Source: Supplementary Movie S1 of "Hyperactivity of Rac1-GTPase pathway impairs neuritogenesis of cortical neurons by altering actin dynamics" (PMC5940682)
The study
The authors compare cortical neurons from wild-type mice and from mice lacking ArhGAP15, a protein that negatively regulates the small GTPase Rac1, to test how Rac signalling affects neuron shape, neurite growth and the actin cytoskeleton.

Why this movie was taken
It is the wild-type example for the actin imaging. Neurons were dissociated from embryonic day 15.5 mouse cortex, electroporated with LifeAct-RFP (red, binds dynamic actin) and filmed live after 2 days in culture, at 37 °C and 5% CO2, with a 40x oil objective. Single panel: red fluorescence over a grey transmitted-light image; in the frames seen, one cell is clearly red and its neighbours are not. The methods give one frame every 10 s for 5 min, which fits the 31 frames. No clock or scale bar is visible. The authors analysed the growth cone of each neuron's longest neurite, but no structure is labelled in the frames.

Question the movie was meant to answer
How does the labelled actin in a wild-type neuron, particularly at its growth cones, behave over a few minutes?

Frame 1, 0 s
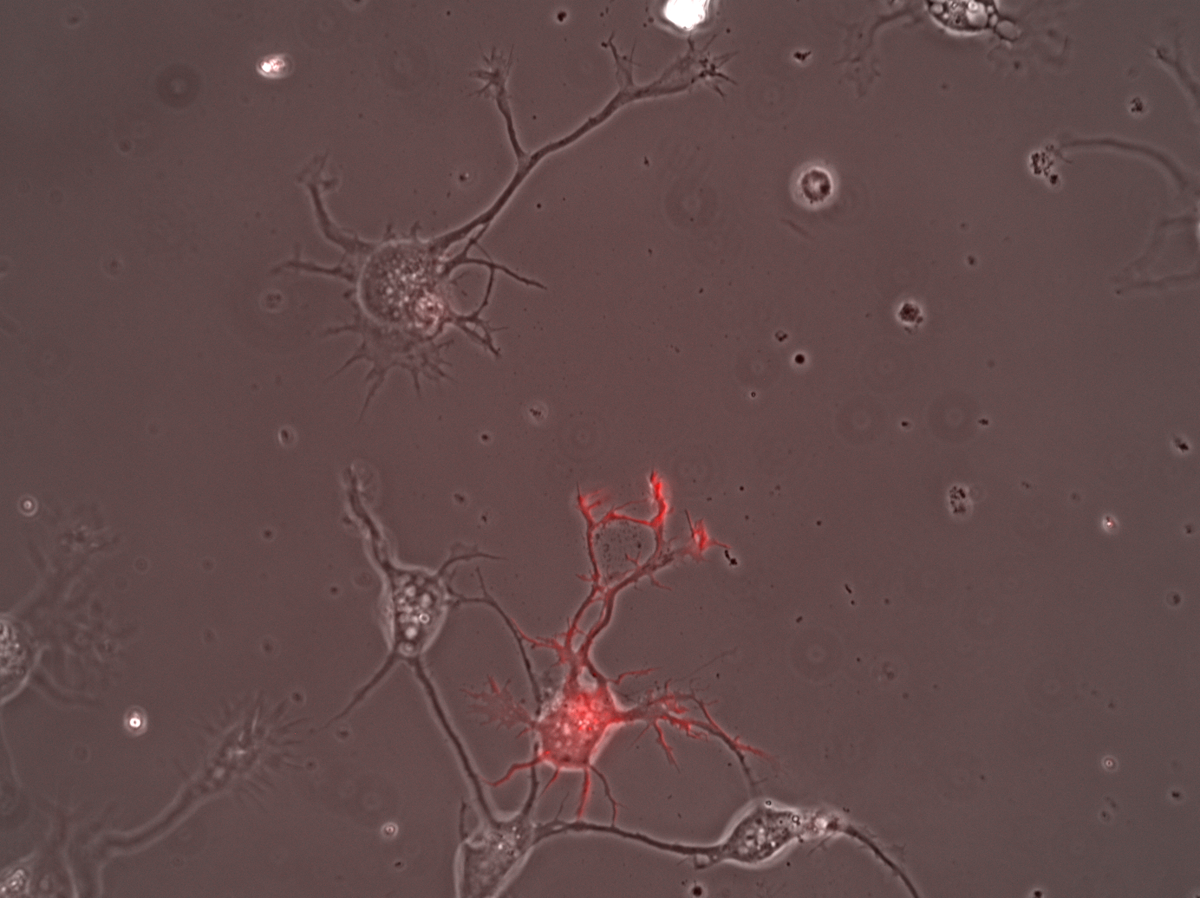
This embryonic cortical neuron, two days after plating, is building its processes, and its growth cones are the motile ends that steer and extend them. In growth cones generally, actin filaments polymerise at the leading membrane, flow rearward under myosin II pull and are disassembled, while microtubules fill the shaft behind. Bundled filaments form filopodia and branched networks form lamellipodia. Rac1-GTP promotes the branched networks through WAVE and Arp2/3, and ArhGAP15 switches Rac1 off. Here that brake is intact, so the movie tests how actin turns over under normal Rac control.

The neuron has already sent out many neurites, and no single axon is obvious. LifeAct-RFP is concentrated at the tips of the long, branched processes extending from one side of the soma, whereas their shafts are dimmer, as expected if filamentous actin is richest in growth cones. Fine spikes, probably filopodia, project from these tips and along the shafts, and a fringed, fan-like protrusion spreads from the soma's flank. Actin-rich branches also border a rounded, granular area, perhaps a thin lamella or cell remnant. The soma's strong signal may partly reflect its thickness and unbound probe. Some processes lie against unlabelled neighbours' neurites. Whether any tip is advancing or retracting cannot be judged yet.

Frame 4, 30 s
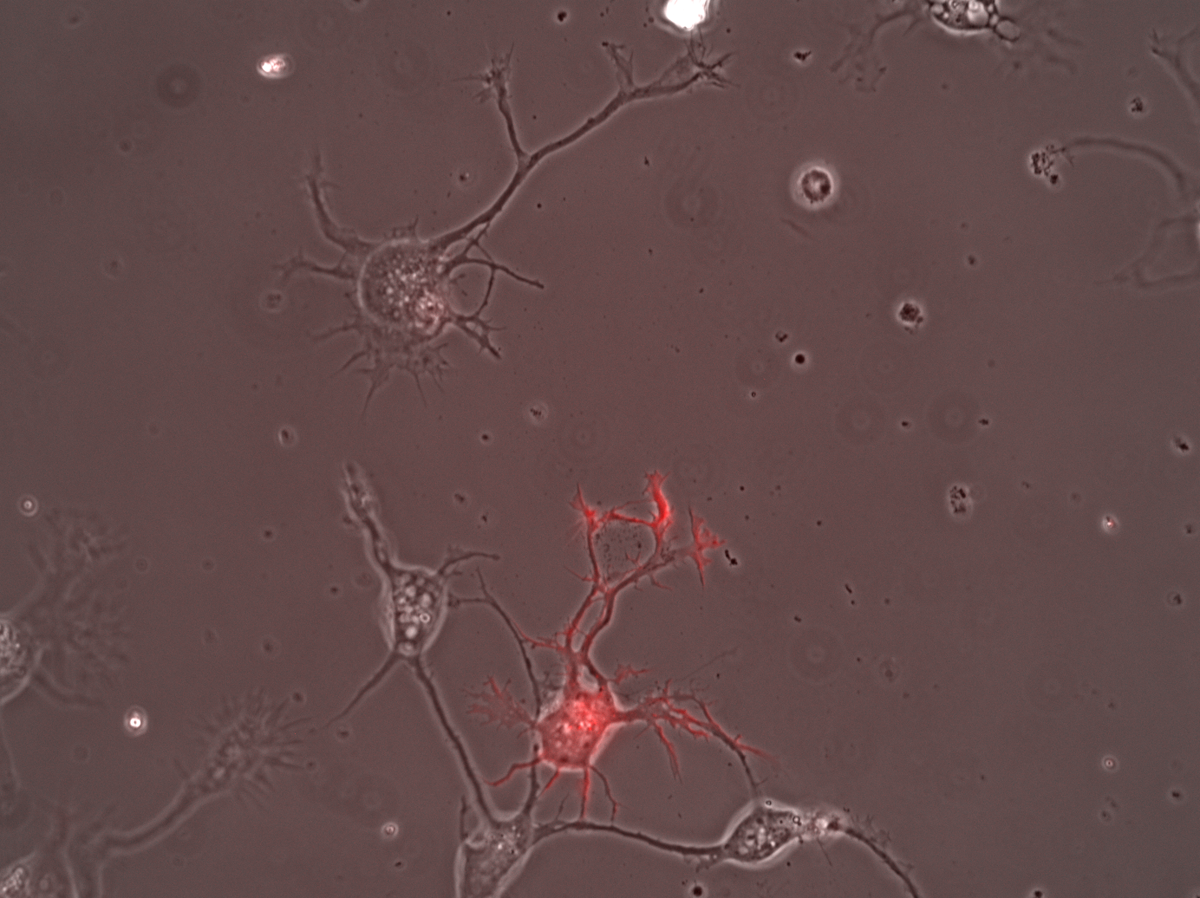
The neuron is reshaping actin at its growth cones within tens of seconds, while its soma and neurite shafts hold their positions. At the outermost tip, a compact actin knot with a slender arm opens into a star: the arm shortens and broadens, and by 20 s a spike has grown out on the opposite side from an existing one, with a thin veil widening between the projections by 30 s. LifeAct-RFP is dimmer per area there although its total rises slightly, so the same filaments, plus a few more, lie in a thinner sheet.

The neighbouring process keeps the brightest actin, but this zone shifts from its tip back toward its base, and the tip ahead of it frays into a ragged crown of short spikes. The third tip replaces spikes on one side with others facing outward. A slender process near the soma fills in with a small veil along its base.

This mix of growth and withdrawal suggests local assembly and disassembly, probably filopodial bundles joined by Arp2/3-branched veils, as Rac1 promotes elsewhere. The neurites show no clear net advance, so the cones appear to be exploring.

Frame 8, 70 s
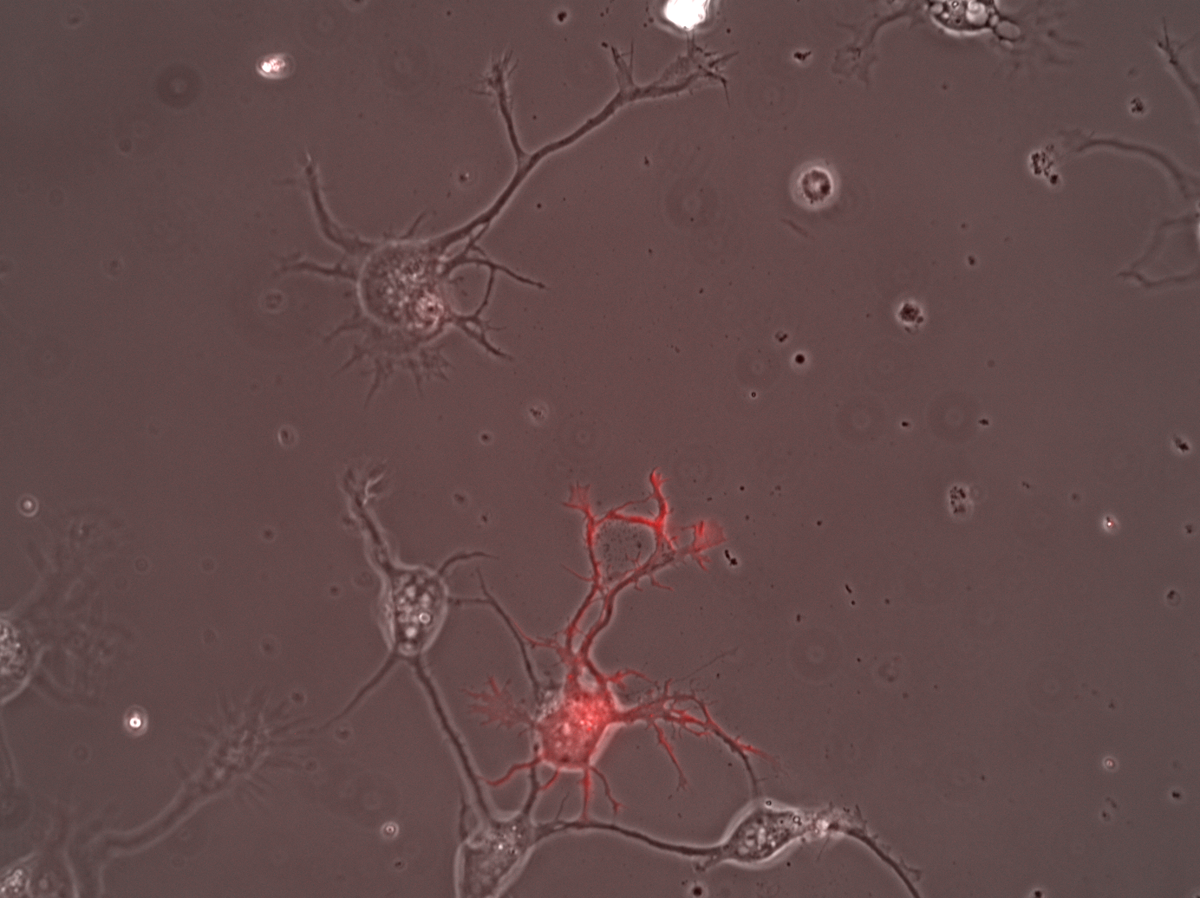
The outermost growth cone switches from a spiky form to a sheet-like one. Its veil spreads between the spikes by 40 s and becomes a broad fan by 70 s, while the long opposing spikes shorten or merge into it. This fits branched, probably Arp2/3-dependent assembly filling the gaps between filopodial bundles, the kind of protrusion Rac1 favours elsewhere. A brighter LifeAct-RFP patch remains behind the fan's thin edge, perhaps gathered bundles or a fold of the sheet.

The neighbouring process moves actin rearward: its outer part thins and loses about a third of its LifeAct-RFP, while its base, where the actin-rich bridge joins, gains a similar proportion and the bridge also brightens. Bleaching cannot explain this, because the cell's total signal is steady. Retrograde flow or myosin-driven contraction of a bundle could carry filaments back, though disassembly at the tip with new assembly at the base is possible. By 70 s a thin spike from the outermost cone's rear points across the gap toward that base.

The third tip opens from a spike with a narrow veil into a small, fingered fan. Such asynchrony suggests local control in each cone. An unlabelled neighbour's tip also reshapes, so this motility does not require the probe. The shafts still show no clear net advance.

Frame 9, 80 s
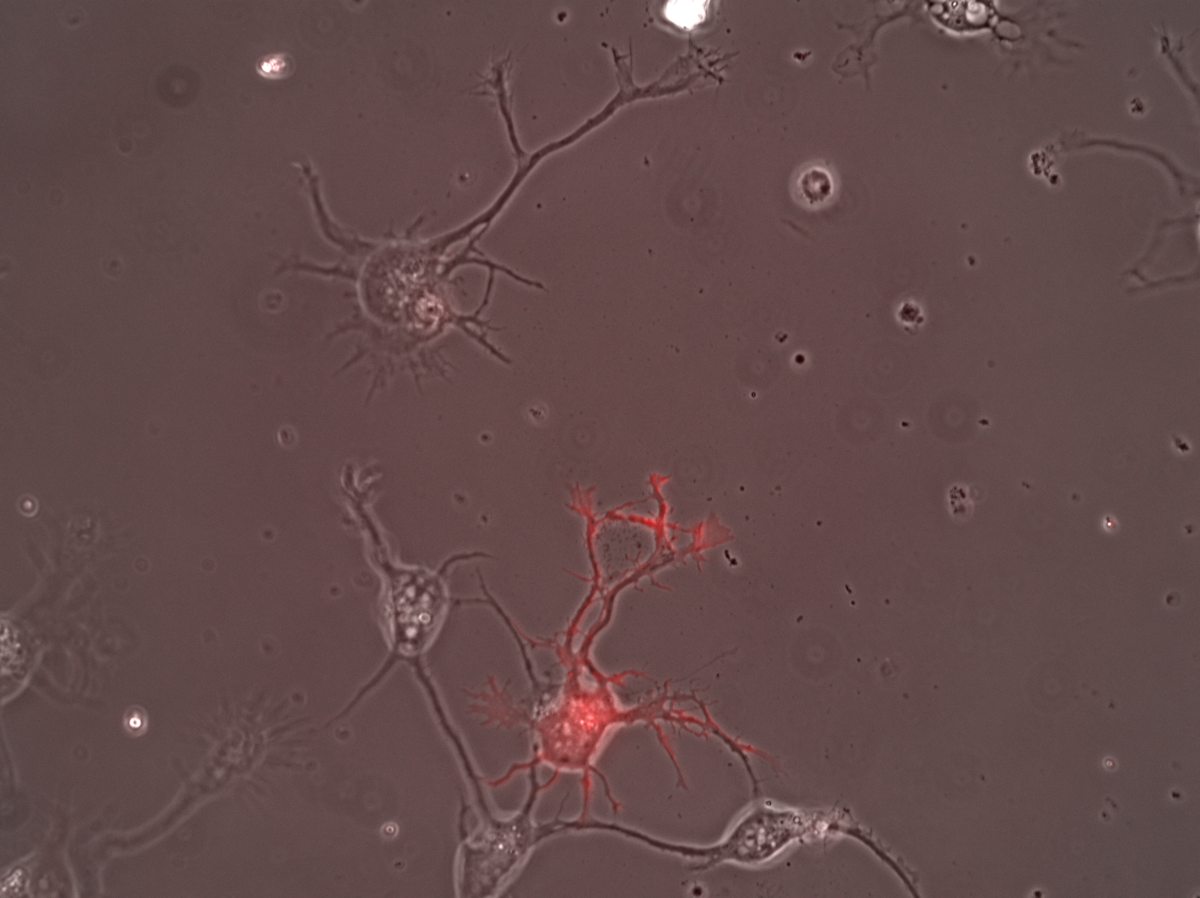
The growth cones are cycling between sheet and spike forms, each on its own schedule, within a single 10 s interval. The outermost cone still protrudes: its fan reaches slightly farther from the shaft and its rounded edge becomes angular, with pointed corners where bundled filaments probably push ahead of the branched network. The LifeAct-RFP-rich patch stays at the fan's rear, consistent with filaments gathering where the sheet meets the neurite, although a fold could look the same.

The neuron also joins two of its own processes: the thin spike at the outermost cone's rear now runs as a continuous actin strand to the base of the neighbouring process, in line with the bridge beyond. It is probably a filopodial contact, though overlap at different heights cannot be excluded.

The third tip's veil opens into separate fingers and its sideways spike shortens, so part of the sheet between the bundles has probably disassembled or withdrawn. The neighbouring tip pulls back its leading spike and flares into a short, bright wedge, but the process behind it stays dim, so this is compaction or local assembly at the very tip and not recovery of the actin lost earlier. The main shafts and soma hold their positions.

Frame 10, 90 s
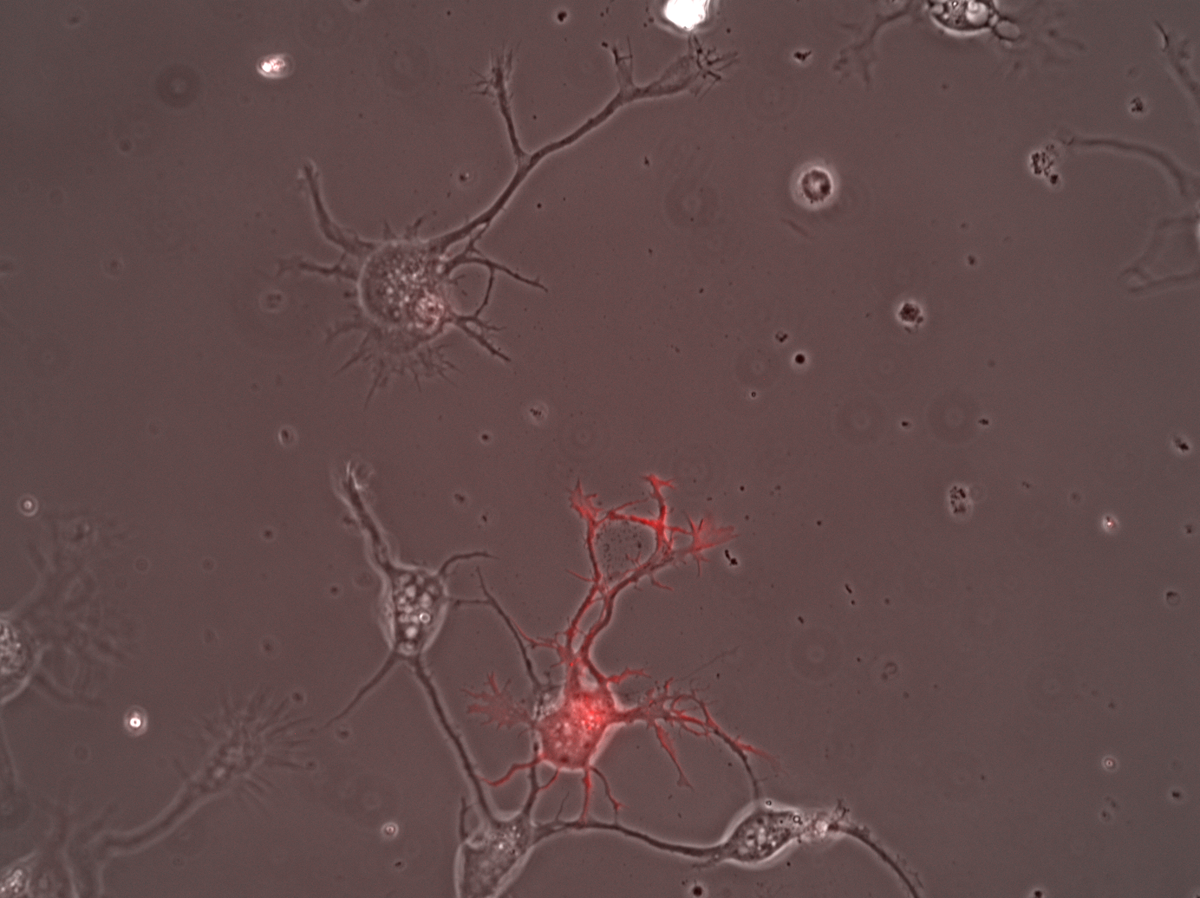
The outermost growth cone now passes from sheet back to spikes. Its continuous fan splits into pointed rays with gaps between them; the longest reaches slightly past the old edge, while a sharp spike stands out at the cone's rear. The veil between the bundles has probably been disassembled or drawn back as the bundles persist or elongate, so protrusion and withdrawal occur side by side within one cone. The LifeAct-RFP patch at the fan's rear is now less compact and more streaked, which favours gathered bundles over a simple fold, though not decisively.

The third tip does the opposite: its separate fingers are replaced by a denser wedge with one leading spike, either because bundles converged or because the web between them refilled. The neighbouring tip's wedge opens into two arms, so its compact state lasted only about 10 s. An unlabelled neighbour's lobed tip also narrows. With the shafts still in place, this remains exploration, not net outgrowth.

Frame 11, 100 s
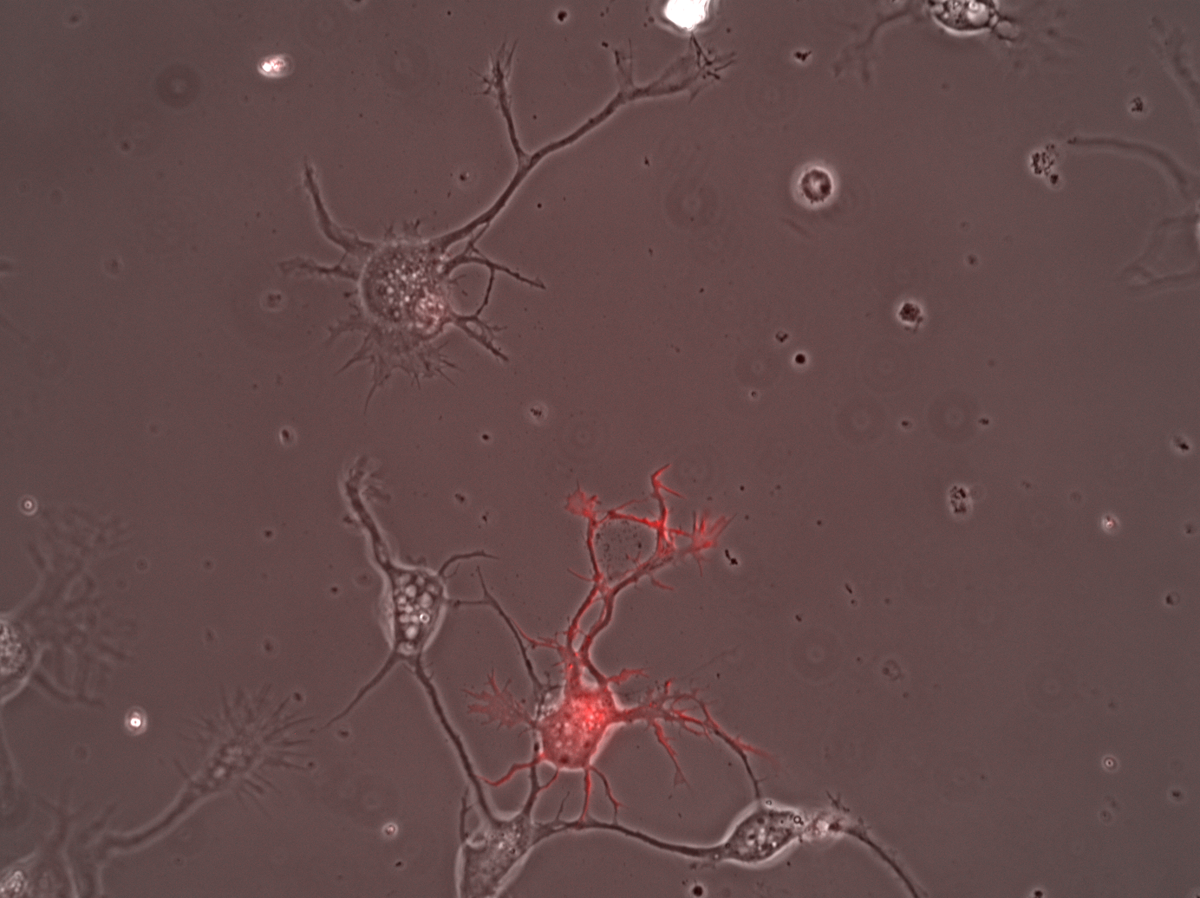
The neighbouring tip now extends filopodia: its two stubby arms become long, thin spikes diverging from a slender stalk, one reaching clearly beyond the tip's previous limit. Such tapered growth within 10 s fits bundled filaments elongating at their tips, probably through formin- or Ena/VASP-type assembly, although an existing veil collapsing onto its bundles could add to the effect.

The outermost cone continues from sheet to spikes. Its outward flank draws in while distinct rays point more toward the neighbouring tip, so bundles have either pivoted or been replaced by new ones; 10 s sampling cannot tell which. The third tip moves the opposite way, its wedge broadening into a rounded, short-spiked fan, probably as branched actin refills the web between bundles.

Background signal is higher in this frame, so I read these changes from shape rather than LifeAct-RFP brightness. The shafts and the actin-rich bridge hold their positions, so the spike's reach is not yet neurite elongation.

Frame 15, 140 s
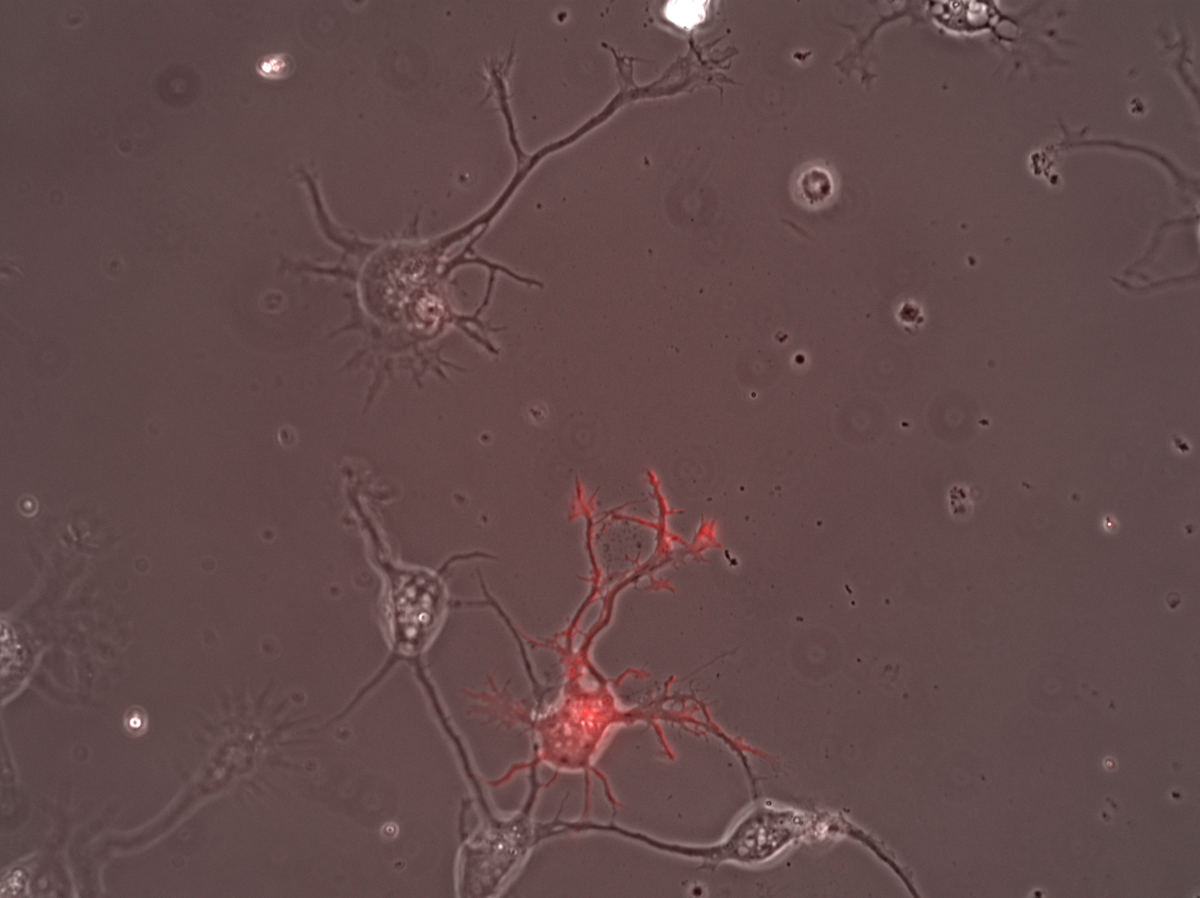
The growth cones move into a mainly withdrawing phase. Over 40 s the outermost cone gathers its separate rays: they draw together by 110–120 s, then shorten into a compact wedge with stubby corners. Its area falls by about a quarter while its total LifeAct-RFP hardly changes, so it brightens mainly because existing filaments are packed closer. Myosin II-driven retrograde flow outpacing assembly at the edge could pull the bundles in this way.

The neighbouring tip's long spikes are also short-lived: its fork straightens by 120 s, the side spike stays long until 130 s but is about half that length at 140 s, and the leading end becomes blunt and shorter. The third tip loses its rounded fan and narrows to a leading spike with small side spikes, so veil loss need not remove every bundle. A slim, fan-tipped process beside the soma also withdraws, roughly halving its length.

The actin-rich bridge starts to thin, whereas the strand between the outermost cone and the neighbouring process thickens and persists. Protrusion continues elsewhere: a simple side spike on the outermost cone's shaft opens into a small fingered fan. The main shafts stay in place, so these cycles have not yet produced lasting outgrowth.

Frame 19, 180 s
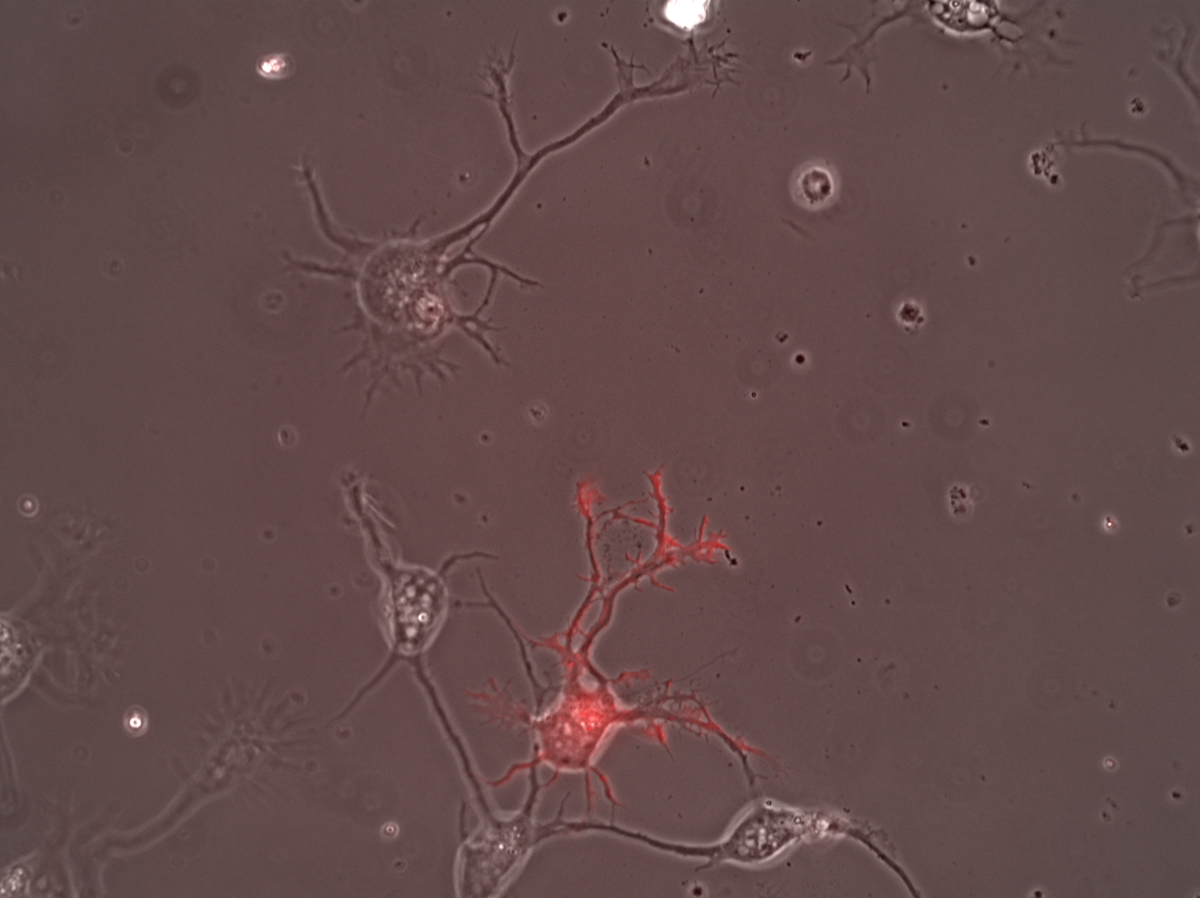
The growth cones shift back from compaction to protrusion, so the withdrawing phase at 140 s was one part of a cycle and not a collapse. The outermost cone's wedge breaks into a star of rays by 160 s; these then lean outward, and by 180 s the cone is a spread of spikes, one long and upright and another reaching the dark particle's edge. Its LifeAct-RFP is now distributed along the rays, consistent with renewed bundle elongation as the compact network disperses.

Behind the cone, the neuron closes the gap between two processes: the strand from the neighbouring process's base is drawn down toward the outermost shaft, and an actin web fills the corner, so LifeAct-RFP in this distal shaft rises by about three-quarters. Zippering of the strand or local assembly could do this. The bridge keeps thinning.

The neighbouring tip stays narrow until 170 s, then flares into a small fork, while its side spike shrinks. The third tip splits into fingers, then becomes a blunt tuft; its blurred edge may be a ruffle lifting off the substrate. The small fan on the outermost cone's shaft narrows to a single spike, so it was transient too. The main shafts otherwise remain in place.

